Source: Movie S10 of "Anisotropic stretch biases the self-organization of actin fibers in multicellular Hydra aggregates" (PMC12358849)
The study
The authors dissociate Hydra vulgaris body columns into single cells, pellet them into aggregates that can regenerate whole animals, and film how actin fibers become organized. They also change the physical constraints on the tissue (topology, geometry, stretch).

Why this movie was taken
It belongs to the stretch perturbation. A roughly one-day-old aggregate is embedded in 2% agarose against a 200 µm wide nylon thread; pulling the thread out leaves a cylindrical hole, so the tissue is confined except there. Filming starts just after the hole is made. The hole is not marked in the frames. Cells express LifeAct-GFP, labelling actin in the ectoderm (the outer layer), shown in grey. Single panel, live spinning-disk microscopy, shown as a maximum-intensity projection. The printed clock gives hours after aggregation (hpa), from 22:00 to 36:00 over 85 frames, about 10 min apart; the caption says filming ran to 45 hpa. Scale bar 100 µm.

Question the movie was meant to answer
What happens to the aggregate's shape and to its actin fibers over time under this confinement, and where?

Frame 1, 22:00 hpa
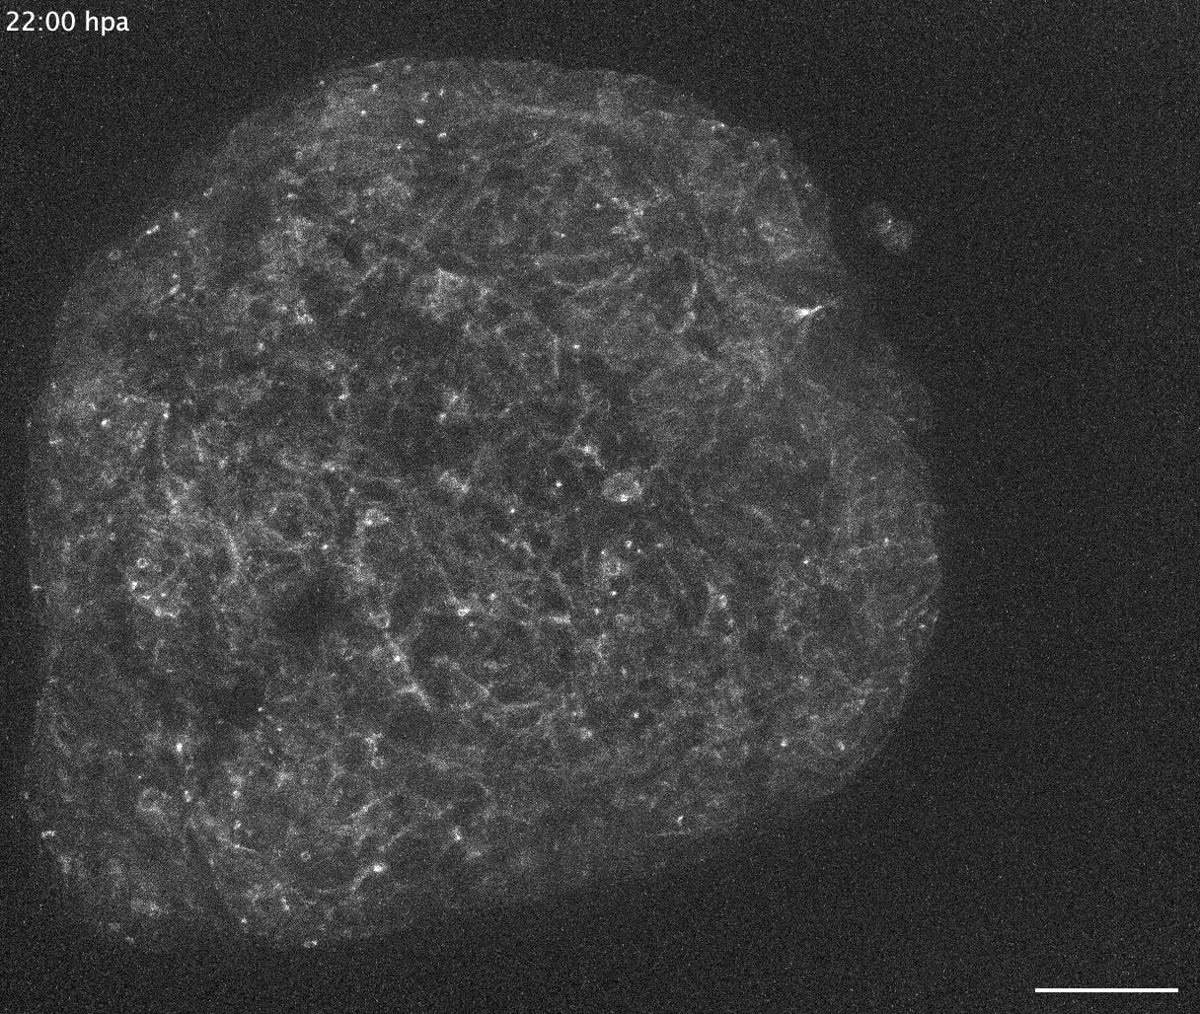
The system is a ball of Hydra tissue, about 0.65 mm across, rebuilding itself from dissociated body-column cells. In such aggregates, ectodermal and endodermal epithelial cells sort into an outer and an inner layer around a matrix and a fluid-filled lumen. Each epithelial cell is also a muscle cell, with contractile actin fibers at its base. In an intact animal the ectodermal fibers run parallel to the body axis, but dissociation and random mixing erase that order, so the cells must rebuild it with their neighbours. Fluid uptake into a closed lumen normally inflates and stretches the tissue. Here stiff agarose should resist that expansion except at the hole, so the experiment asks whether local freedom to deform, and hence stretch, guides fiber alignment.

At 22 hpa the ectoderm forms a continuous mass, but its actin lacks long-range order: LifeAct marks short, faint strands in many directions, together with cell outlines and bright puncta. A few strands run side by side locally, none across the tissue. The margin is broadly rounded, with a shallow notch beside an intense actin focus, possibly a local contraction or a cell-junction accumulation. A faint, low dome next to the notch may already be tissue entering the hole, but it is too small to be sure, and this surface view cannot show whether a lumen has formed.

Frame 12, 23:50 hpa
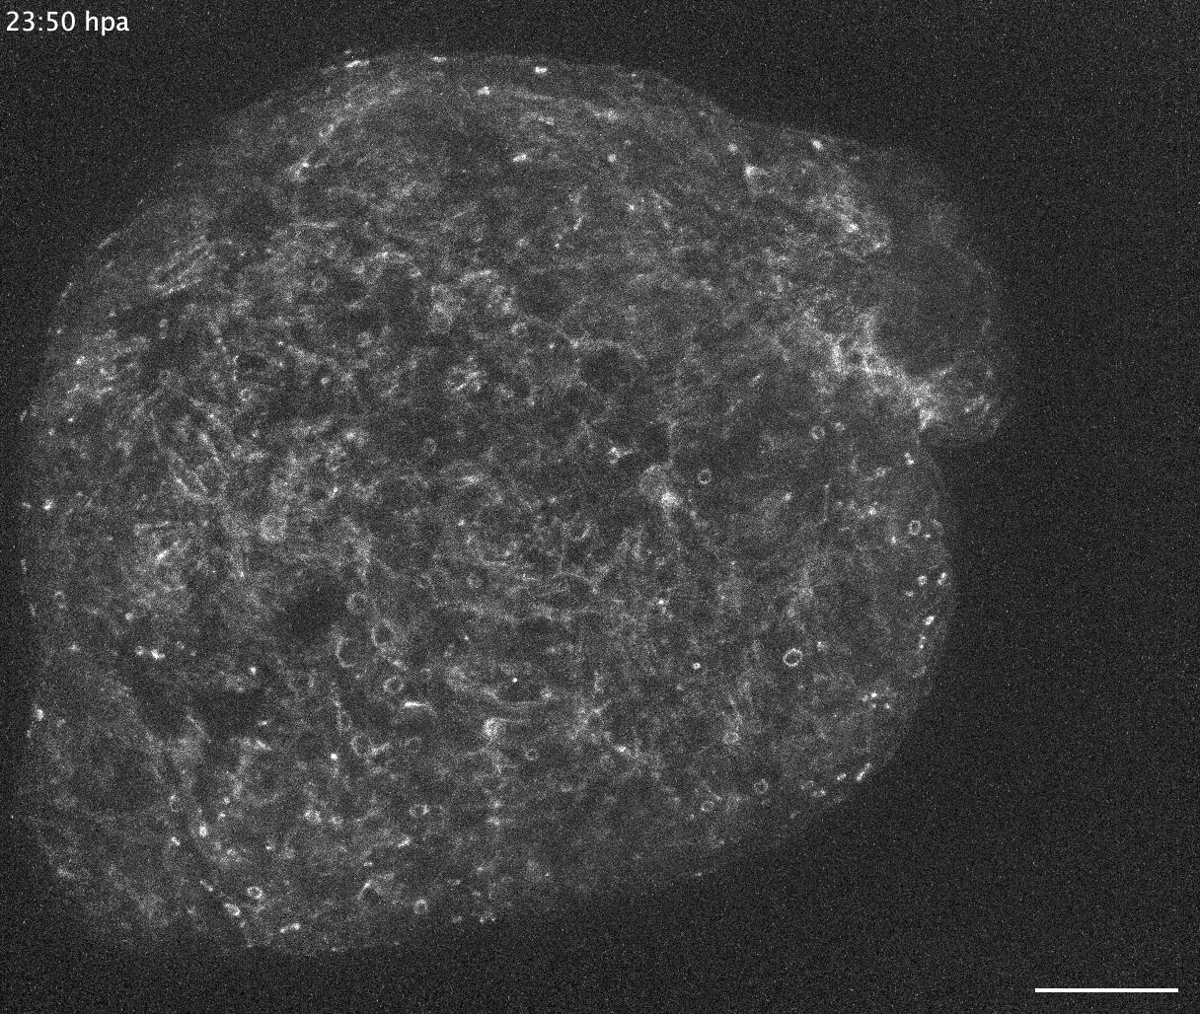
The aggregate is now pushing tissue out at one place, the flank beside the notch, so the agarose hole probably lies there. The faint dome seen at 22:00 advances by about 10 µm in each frame, widens across the notch fastest between 22:30 and 23:00, and by 23:10 stands about 85 µm beyond the old notch margin, or about 50 µm beyond the dome's own starting edge. It then barely advances. The rest of the outline stays nearly fixed, as expected if agarose holds it. Tens of minutes is too fast for growth by cell division; internal pressure or contraction of the confined tissue probably squeezes cells through the opening.

The ectoderm builds up actin at the base of the lobe, where a strong, irregular network appears from about 23:00 and persists, while the cap stays actin-poor. This may be contractile actin recruited at the neck, although folded tissue overlapping in projection could add signal. It is not yet a parallel fiber array. The earlier focus at the notch faded by 22:20, so it was transient.

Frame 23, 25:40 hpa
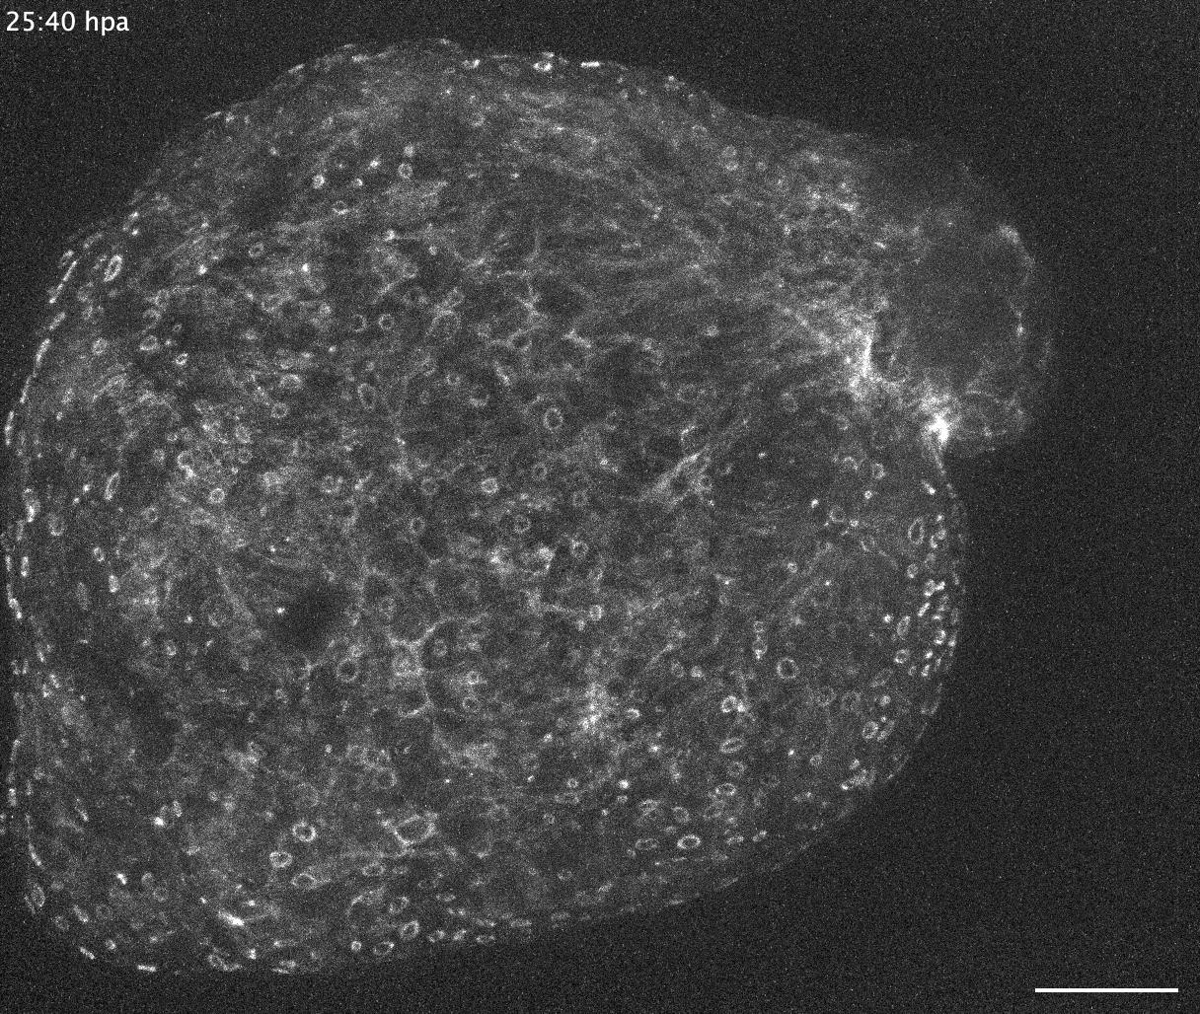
The ectoderm is beginning to order its actin near the opening. Faint, roughly parallel strands run along the shoulder and the adjoining upper flank and converge on the neck, becoming clearer by 25:20 to 25:40, while the central and lower surface stays disordered. Neck actin condenses into a few intense foci, as expected if contractile actin gathers there and tension pulls neighbouring fibers into line, although tissue flow toward the hole could also orient them. The lobe gains about 30 µm overall but not steadily: it draws back roughly 15 µm at 24:00–24:20 and again at 24:50–25:10 before pushing on, probably as contraction and internal pressure trade off. Its cap is still actin-poor apart from a brighter rim. The body margin also moves out on several sides, its visible area growing by about 6%, so internal pressure is probably rising and the agarose yields a little.

Elsewhere, star-shaped actin foci with radiating strands peak around 24:40 to 25:00, then fade, suggesting brief local contractions or junction remodelling. From about 24:40, small actin rings multiply across the ectoderm. At the margin they appear as dashes along the surface, so they are probably flat apical structures, perhaps around mounted nematocytes; their identity is not established here.

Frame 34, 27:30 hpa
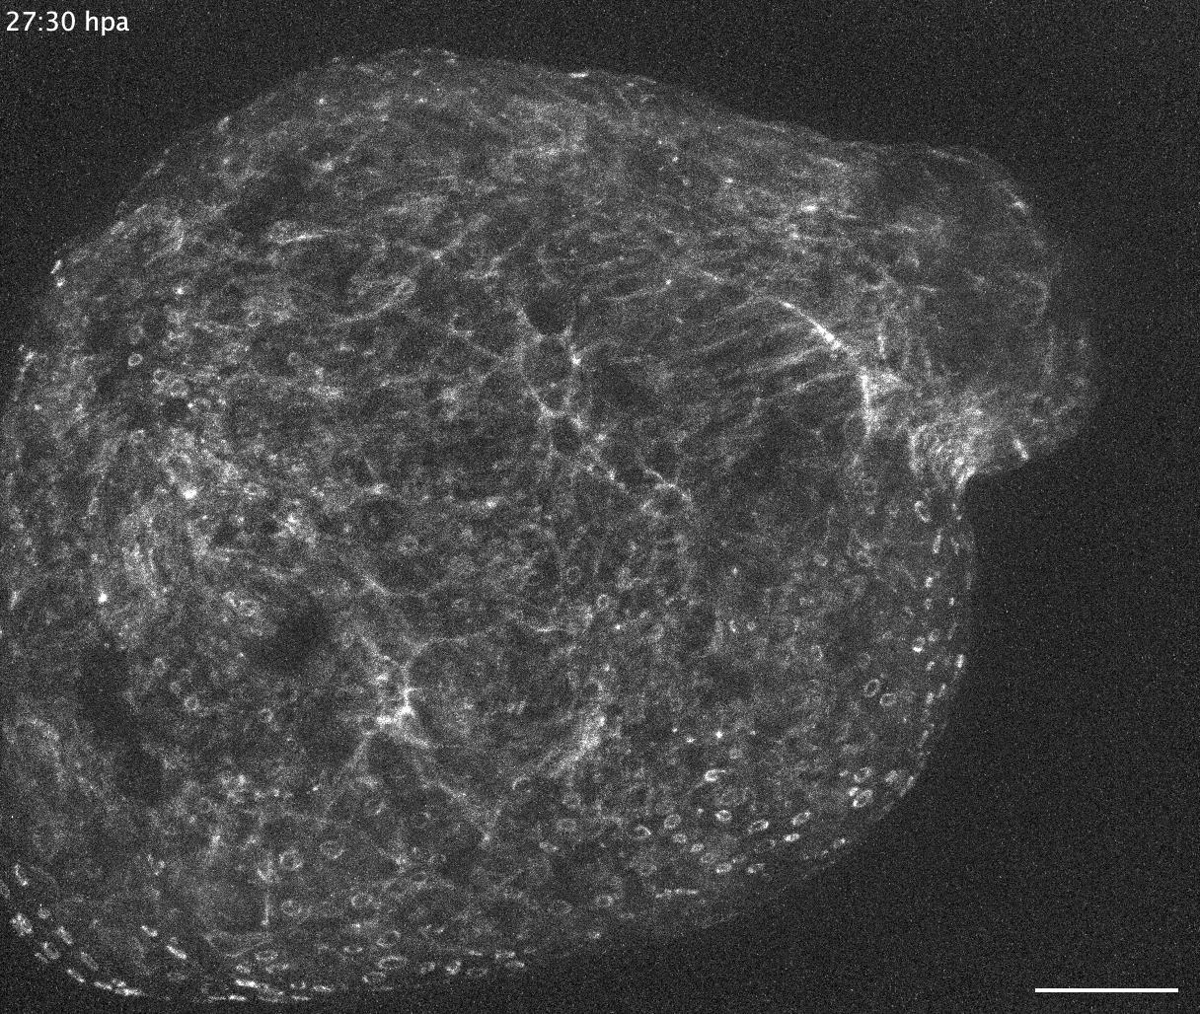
The ectoderm is extending its actin order from the neck back into the body. On the shoulder, the faint strands become a fan of distinct, nearly parallel fibers, clearest from 26:50 to 27:10. They converge on the neck, where the compact foci give way to short parallel bars and then, by 27:30, a more spread-out mesh, with a thick cable on the shoulder beside it. This fits cells bundling and aligning their fibers along tension directed toward the opening, although flow could still contribute. The lobe advances about 30 µm, again with small steps back of 10–15 µm at 25:50 and 26:30, and its cap gains faint strands, so it is no longer uniformly actin-poor.

Away from the opening, order stays local. From 26:40, actin cables form a changing web around dark, rounded areas, probably where groups of cells contract and pull on neighbours. Actin rings thin out centrally but persist near the margin; if they are apical, a shift in imaged depth could explain this. The body also keeps bulging outward, by about 20 µm along its lower margin, consistent with continued internal pressure.

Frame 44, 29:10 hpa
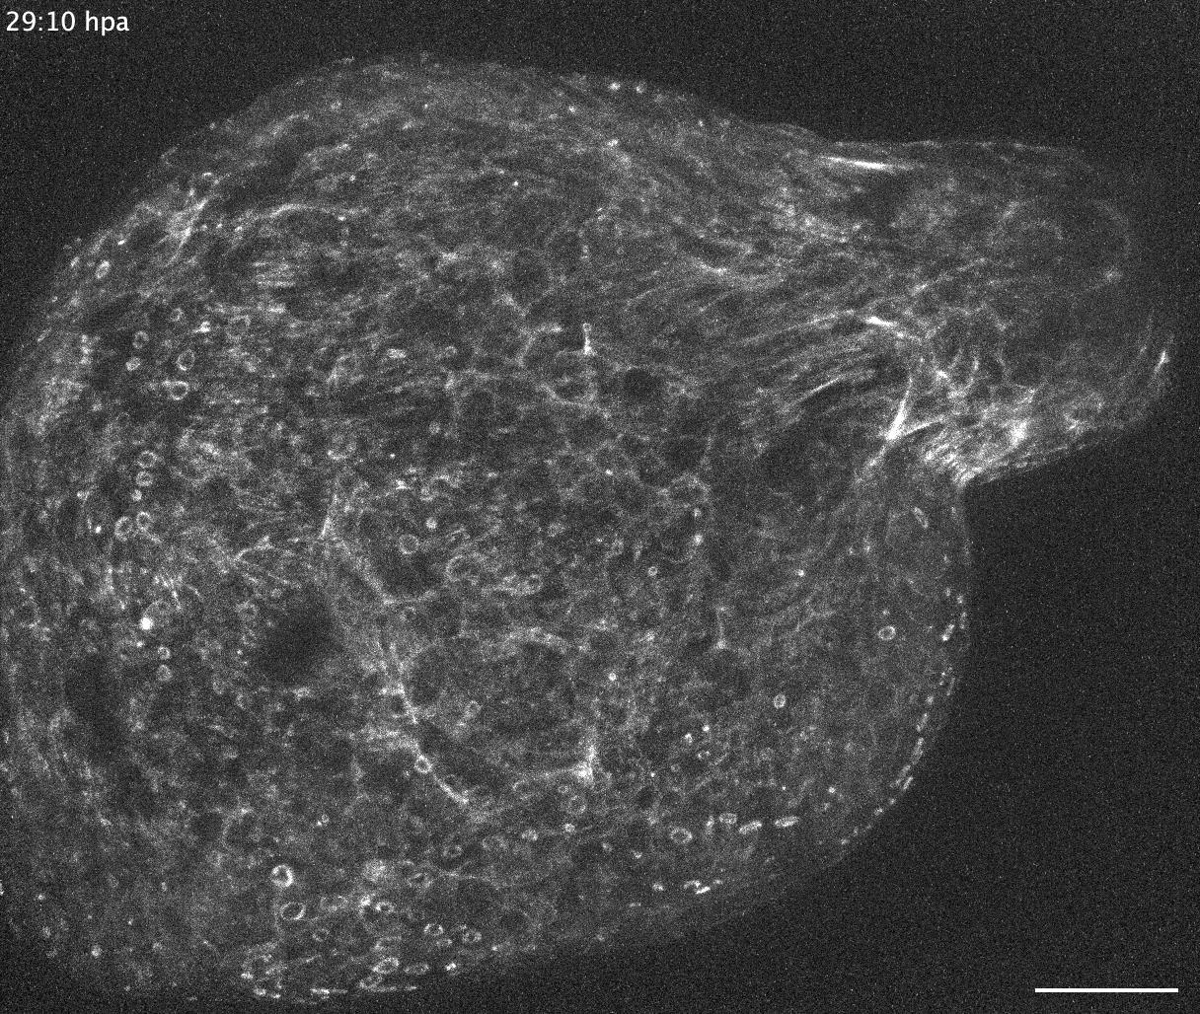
The aggregate is turning its lobe into a finger that fills the hole, and the ectoderm is carrying aligned fibers into it. The lobe lengthens by about 60 µm. Its base is now roughly 200 µm wide, close to the thread's width, which supports the hole's location. It advances by 28:20, draws back about 20 µm by 28:40, then extends again, probably as muscle contraction and internal pressure shift against each other. At 28:30 the body also draws in, by about 2% of its area, ending its steady expansion, and regains only about half of that by 29:10; a small loss of lumen fluid could explain this, but so could lasting contraction.

The thick shoulder cable grows until 28:00, then gives way to many finer parallel fibers by 28:40. By 29:10 these sweep from the shoulder into the neck, with a bundle along the lobe's flank and strands at its base mostly following its long axis. Stretch along the hole probably favors this direction, though flow remains possible. The cap stays sparse.

In the body, the central web loosens and its strongest focus weakens to a thin arc. Short strands line up along the upper and far flanks, so ordering is not exclusive to the opening, only strongest there.

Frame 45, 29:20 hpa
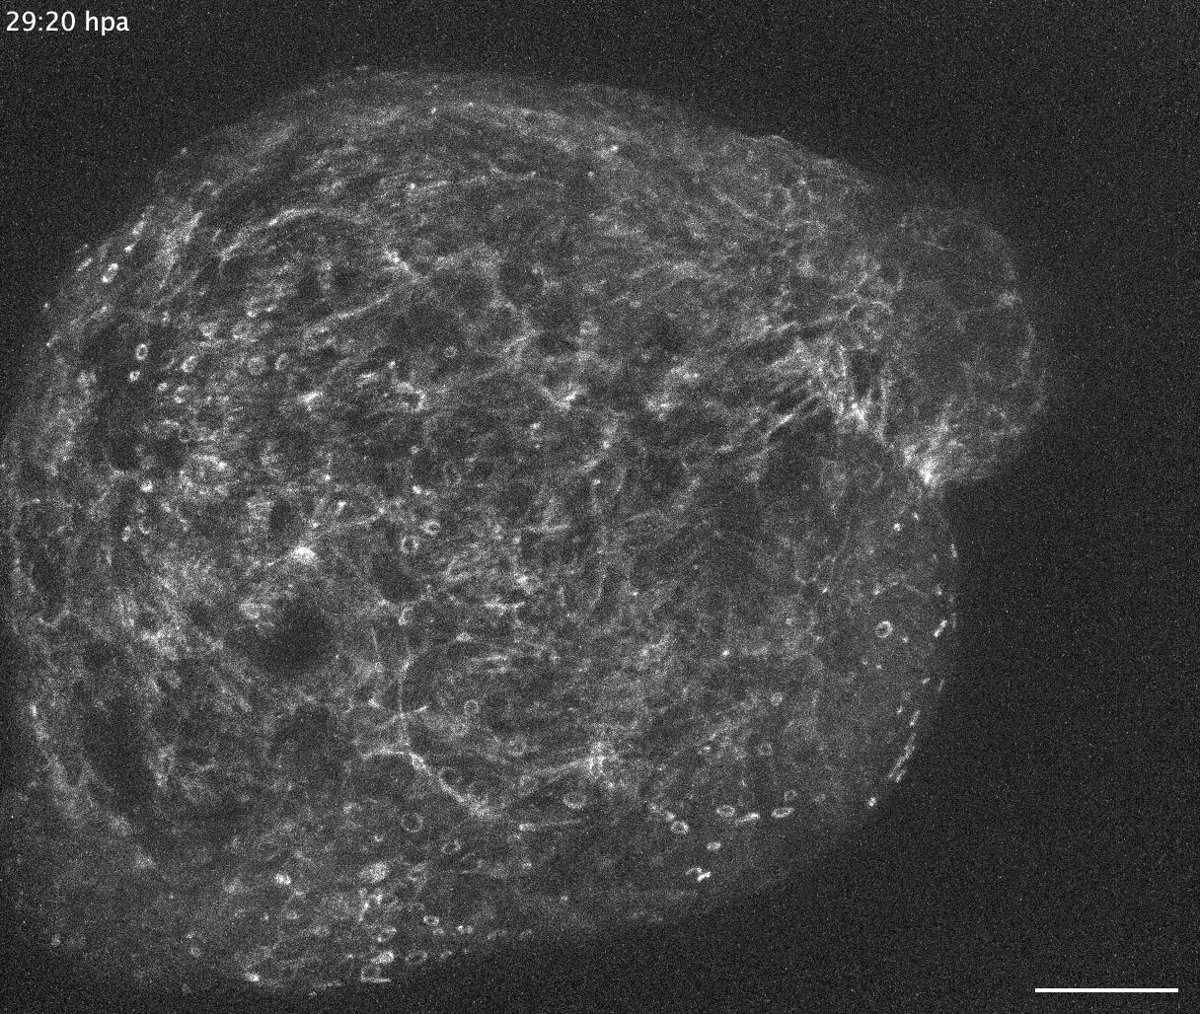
The aggregate abruptly pulls its finger back: within one 10-minute interval the tip retreats about 85 µm, leaving a short, rounded cap, and the lower corner of the neck moves inward by some 20 µm. The body draws in too, by roughly 6–16 µm on most flanks, so the finger's contents have not simply moved back into it: body area falls by about 4% and total area by about 9%. The finger was therefore a reversible extension, not yet a fixed shape.

This is too fast for cell rearrangement or loss of cells. The ectoderm probably contracted along its newly aligned muscle fibers: the long, fine fibers on the shoulder and neck give way to shorter, irregular bars, and actin at the lower neck corner condenses into a compact focus. A partial loss of lumen fluid probably accompanied it. In regenerating Hydra fragments, fiber contraction of inflated tissue opens rupture holes that typically reseal within about 10 min [PMC11925399], so the absence of a visible tear does not exclude one; bulging out of the plane could also hide volume. The shoulder still holds some parallel strands pointing to the neck, so the order is shortened and disturbed rather than erased.

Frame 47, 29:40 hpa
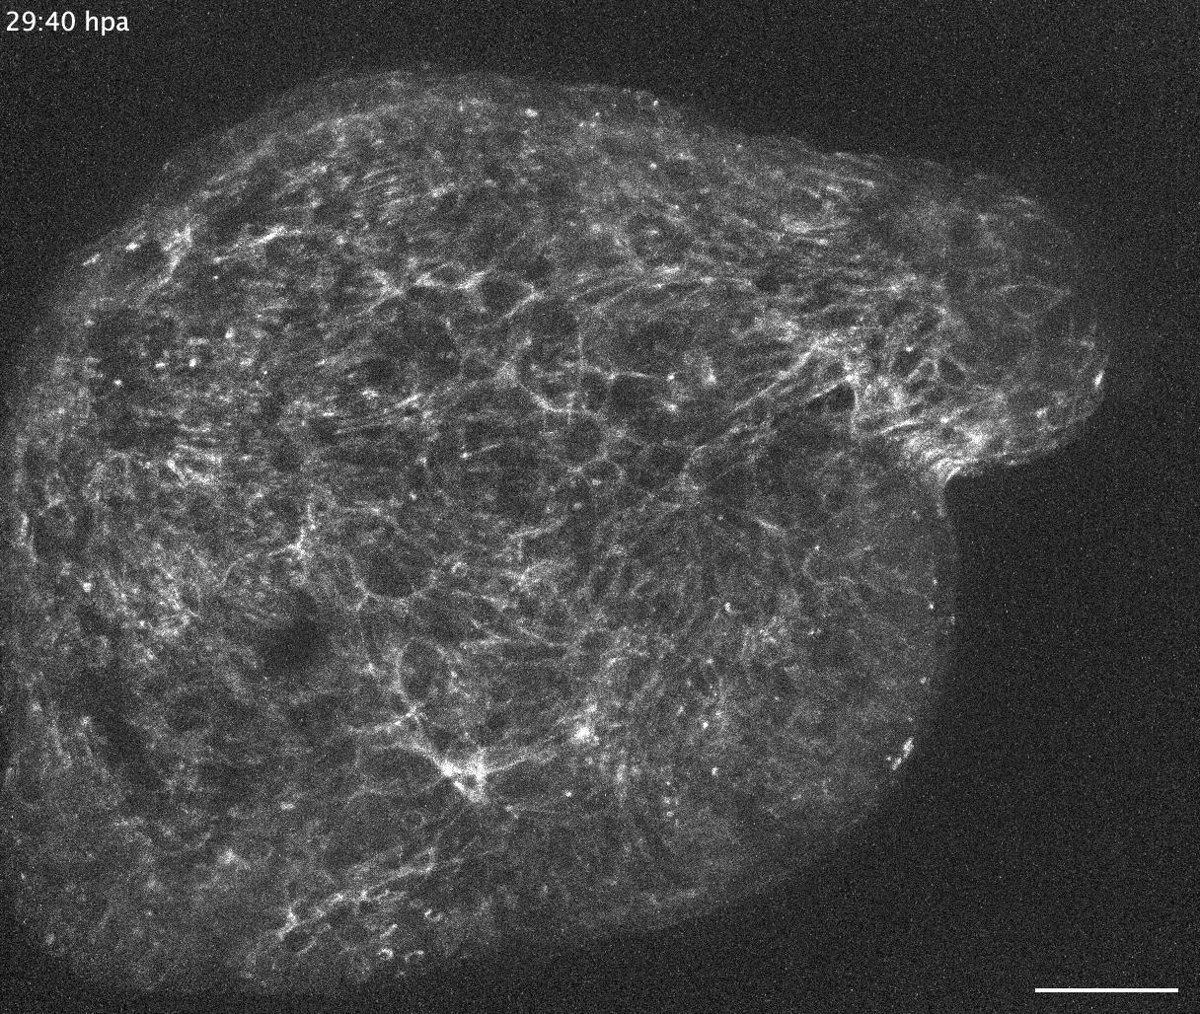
The aggregate is already pushing its finger out again, recovering about two thirds of the abrupt retreat. The tip advances roughly 25 µm by 29:30 and another 30 µm by 29:40. The confined body, however, hardly moves and keeps about 3% less area than before the retreat. Two processes therefore seem to overlap: relaxing muscle lets the remaining pressure re-extend the finger within 20 minutes, while the missing volume is not replaced, as expected if some lumen fluid leaked out and osmotic refilling is slow. A continued mild contraction of the body could look the same.

As the finger lengthens, the ectoderm regains long fibers on the shoulder, running toward the opening, and the compact focus at the lower neck corner spreads into a bundle along the finger's flank. This return within 20 minutes suggests that the cells kept their alignment through the contraction and were restretched, rather than building it anew.

In the body, the cable web around dark, rounded areas sharpens again, and the thin arc gathers into an intense star-shaped focus, probably a new local contraction. Many actin rings vanish as fibers become clearer, perhaps because the imaged depth shifted.

